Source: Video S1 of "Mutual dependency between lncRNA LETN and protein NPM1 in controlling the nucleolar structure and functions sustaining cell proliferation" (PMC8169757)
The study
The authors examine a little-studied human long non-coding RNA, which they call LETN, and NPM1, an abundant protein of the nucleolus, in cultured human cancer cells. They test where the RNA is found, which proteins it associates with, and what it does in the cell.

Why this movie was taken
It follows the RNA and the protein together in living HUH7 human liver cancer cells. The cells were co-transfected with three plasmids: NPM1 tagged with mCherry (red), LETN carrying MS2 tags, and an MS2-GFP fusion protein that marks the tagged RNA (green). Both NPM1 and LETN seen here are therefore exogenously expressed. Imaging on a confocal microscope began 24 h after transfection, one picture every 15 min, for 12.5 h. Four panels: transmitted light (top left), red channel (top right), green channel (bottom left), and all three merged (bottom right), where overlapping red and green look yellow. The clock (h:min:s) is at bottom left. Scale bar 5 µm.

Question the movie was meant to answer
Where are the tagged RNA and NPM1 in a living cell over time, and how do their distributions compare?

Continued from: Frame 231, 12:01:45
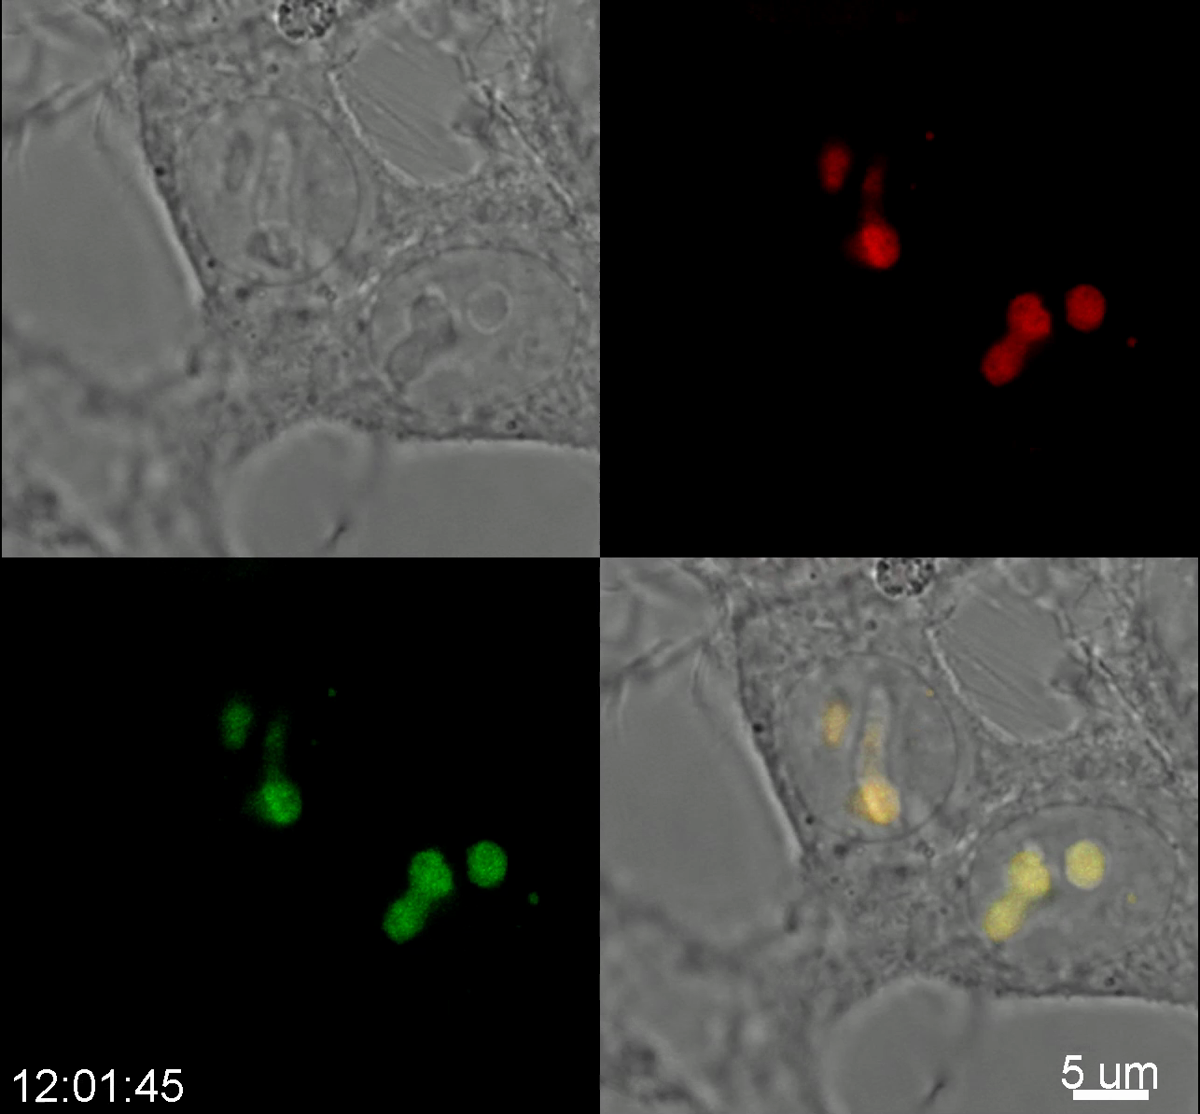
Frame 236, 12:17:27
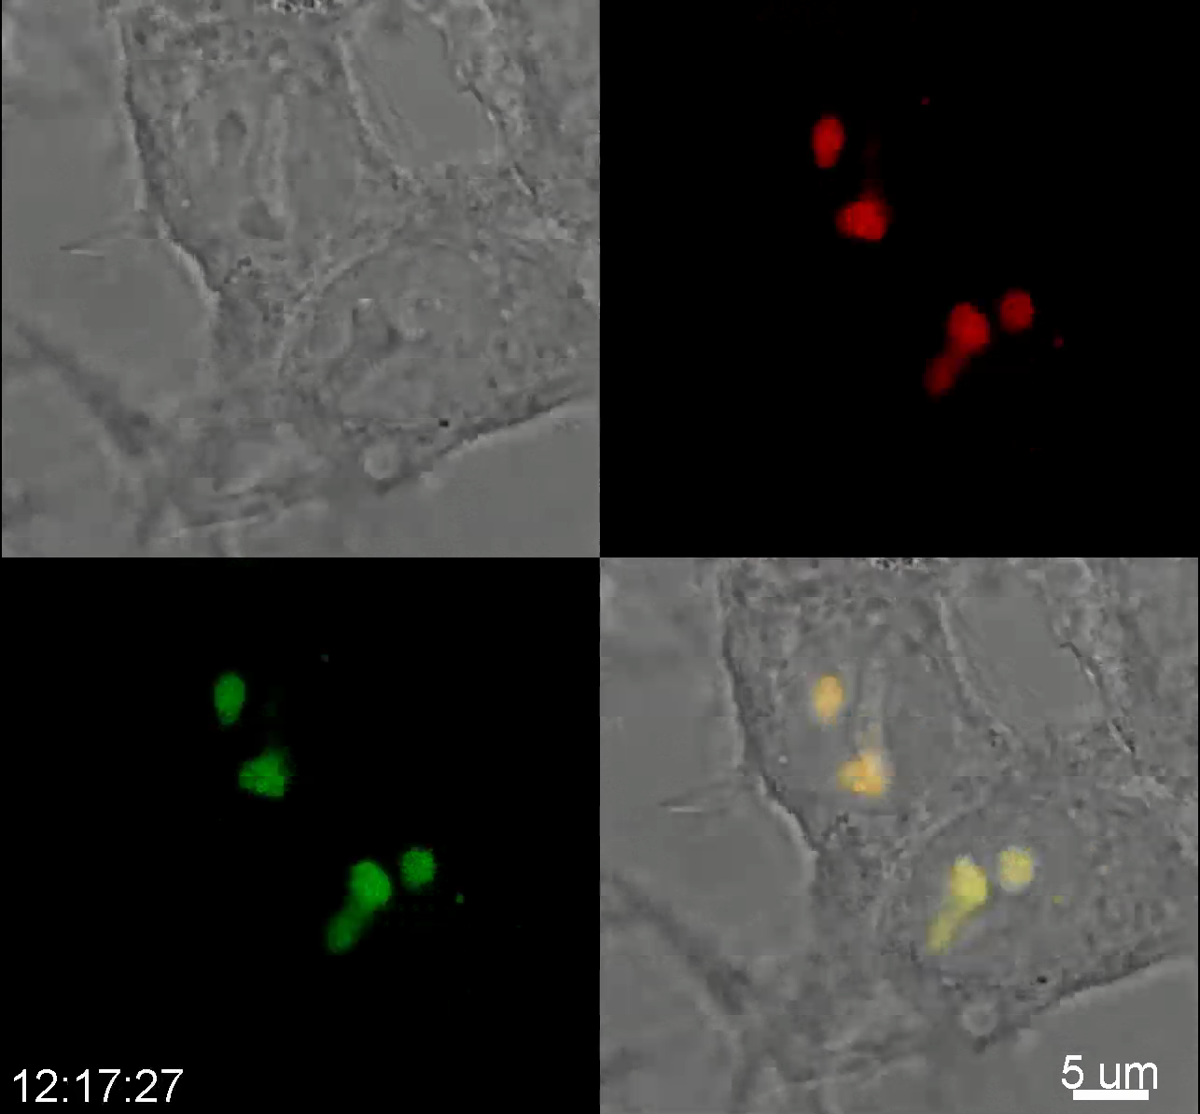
The daughters slide past each other again: in the one new 15-min image, the lower nucleoli shift about 4 µm relative to the upper set but come only about 1 µm closer, so drift alone cannot explain it. Both arrays turn less than about 10°. The lower array's main bodies and speck lie about 14% closer together, which fits a tilting nucleus better than nucleoli drifting independently.

The nuclear rims blur while thin cell processes appear along the margins, so the focal plane has moved, probably toward the substrate. This explains why NPM1 and LETN fade together along the upper strand and lower tail while the upper oval nucleolus brightens. Transmitted light still faintly outlines the upper strand, which argues against breakage. The lower tail remains joined to its lobe.

LETN still matches NPM1 in every larger body. The merge remains tilted toward NPM1 in the upper daughter, whose tiny speck now shows only a trace of LETN, consistent with unequal inheritance or expression.

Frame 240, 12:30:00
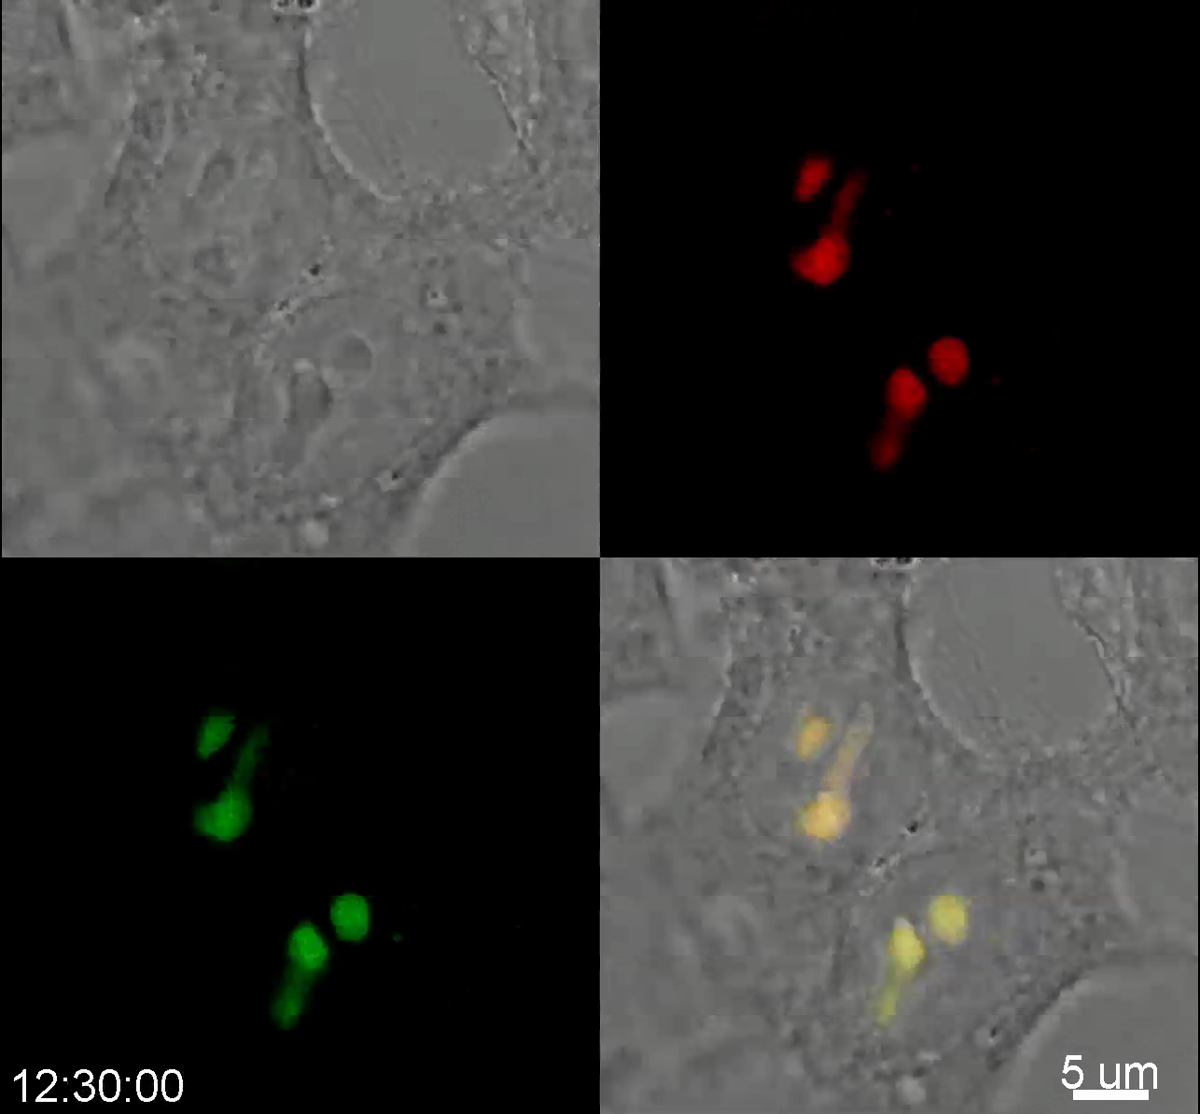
Both daughters keep NPM1 and LETN together as their nuclei probably turn in opposite directions. In the one new 15-min image, the upper nucleoli swing clockwise by about 15–20°, while the lower ones, including the faint speck, swing counterclockwise by about 10–20°. Such coherent, opposed turns fit chromatin-held nucleoli carried by independently rocking nuclei. The sets slide about 2.5 µm past each other with little change in separation.

In the upper daughter, NPM1 and LETN reappear together along the strand, still joined to its nucleolus. This supports focal fading rather than breakage; the cell margins have changed focus again. Neither the strand nor the lower dumbbell has rounded, so relaxation is slow. The round nucleolus beside the dumbbell stays separate. The upper LETN:NPM1 ratio is now about 0.7, against 0.96 in the sister, which still fits unequal inheritance or expression.

Across the movie, LETN shares NPM1's nucleoli through interphase, their disappearance at mitosis and their rebuilding. The amounts are less tightly matched than the places: LETN's signal recovered more slowly after division and later fell behind NPM1 in one daughter. Direct binding or dependence would need biochemical and depletion tests.

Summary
The nucleolus holds RNA and protein together without a membrane, through many weak contacts. From 0:00 to about 4:04, NPM1-mCherry and MS2-GFP-reported LETN filled one large interphase nucleolus, which repeatedly turned or tilted. At 2:18–2:46 both avoided the same small gaps, probably fibrillar centres with their dense shells, placing LETN in the NPM1-rich granular component. From 4:20 the nucleolus looked fragmented inside an intact nuclear rim, and both signals were undetectable by 6:00. Two cells joined at a narrow neck by 6:48 show that this loss was mitotic disassembly, although chromosomes were not seen. In other cells, Cdk1 shuts down rRNA synthesis and loosens NPM1's RNA contacts; mitotic exit reverses this. Shared bodies emerged from 7:16 and stood in both daughters by 7:32, at first poor in LETN relative to NPM1; LETN caught up by about 8:47 as the bodies became fewer and denser. Until 12:30 the nuclei rocked independently, carrying their nucleoli, while some bodies made contacts that may be fusions. Focus changes make exact shapes uncertain.

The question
Tagged LETN and NPM1 occupy the same nucleoli at nearly all times when they can be detected. They match in outline and internal pocket at 0:00, in gaps at 2:18, in every larger daughter body at 8:47, and in strands and dumbbells at 10:15 and 12:30. The movie answers the location question clearly for interphase and rebuilt nucleoli, but not for mitosis, when both are too dim to locate. Their amounts are less tightly coupled than their places: the LETN:NPM1 intensity ratio was near 1 before division, 0.5–0.7 in the new nucleoli at 7:16–7:47, and later fell in one daughter only. The movie shows one cell and its daughters, with both partners overexpressed. MS2-GFP without tagged RNA is not shown, so LETN's own contribution to the signal is untested. Shared location does not prove binding.

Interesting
First, LETN's signal recovered more slowly than NPM1's after division, equally in both daughters. LETN may be recruited late, or MS2-GFP may be slow to return and rebind. Confidence is fairly high for the ratio change here, but low that it is a rule: in another division filmed for the same paper (Video S5, channels labelled only EGFP and mCherry), EGFP recovered ahead of mCherry. Many divisions with faster sampling, swapped fluorophores and an MS2-GFP-only control would test it.

Second, the upper daughter shifts toward NPM1 from about 9:46, reaching a LETN:NPM1 ratio near 0.7 while its sister stays above 0.9. Unequal plasmid inheritance or expression could vary the ratio without separating the two. Confidence is moderate to high for the divergence, because the sisters share the same imaging, but low for its cause. Whole-nucleus ratios across many sister pairs would test it.

Third, daughter nucleoli stay elongated: the upper strand and lower dumbbell are unrounded at 12:30. rDNA tethering or high viscosity could slow relaxation; in simulations, contacts with the chromatin network retard nucleolar coalescence (PMC8613291). Confidence is moderate, because depth is unknown. Fast z-stacks and photobleaching recovery, with and without LETN depletion, would test this.

Fourth, sister nucleolar arrays rock independently, in opposite directions at 12:30. Cytoskeletal forces on each nucleus probably carry chromatin-held nucleoli. Confidence is fairly high for independent turning, because stage drift cannot cause it, but low for mechanism. Labelling lamina and chromatin, then inhibiting dynein or depolymerising microtubules, would test it.

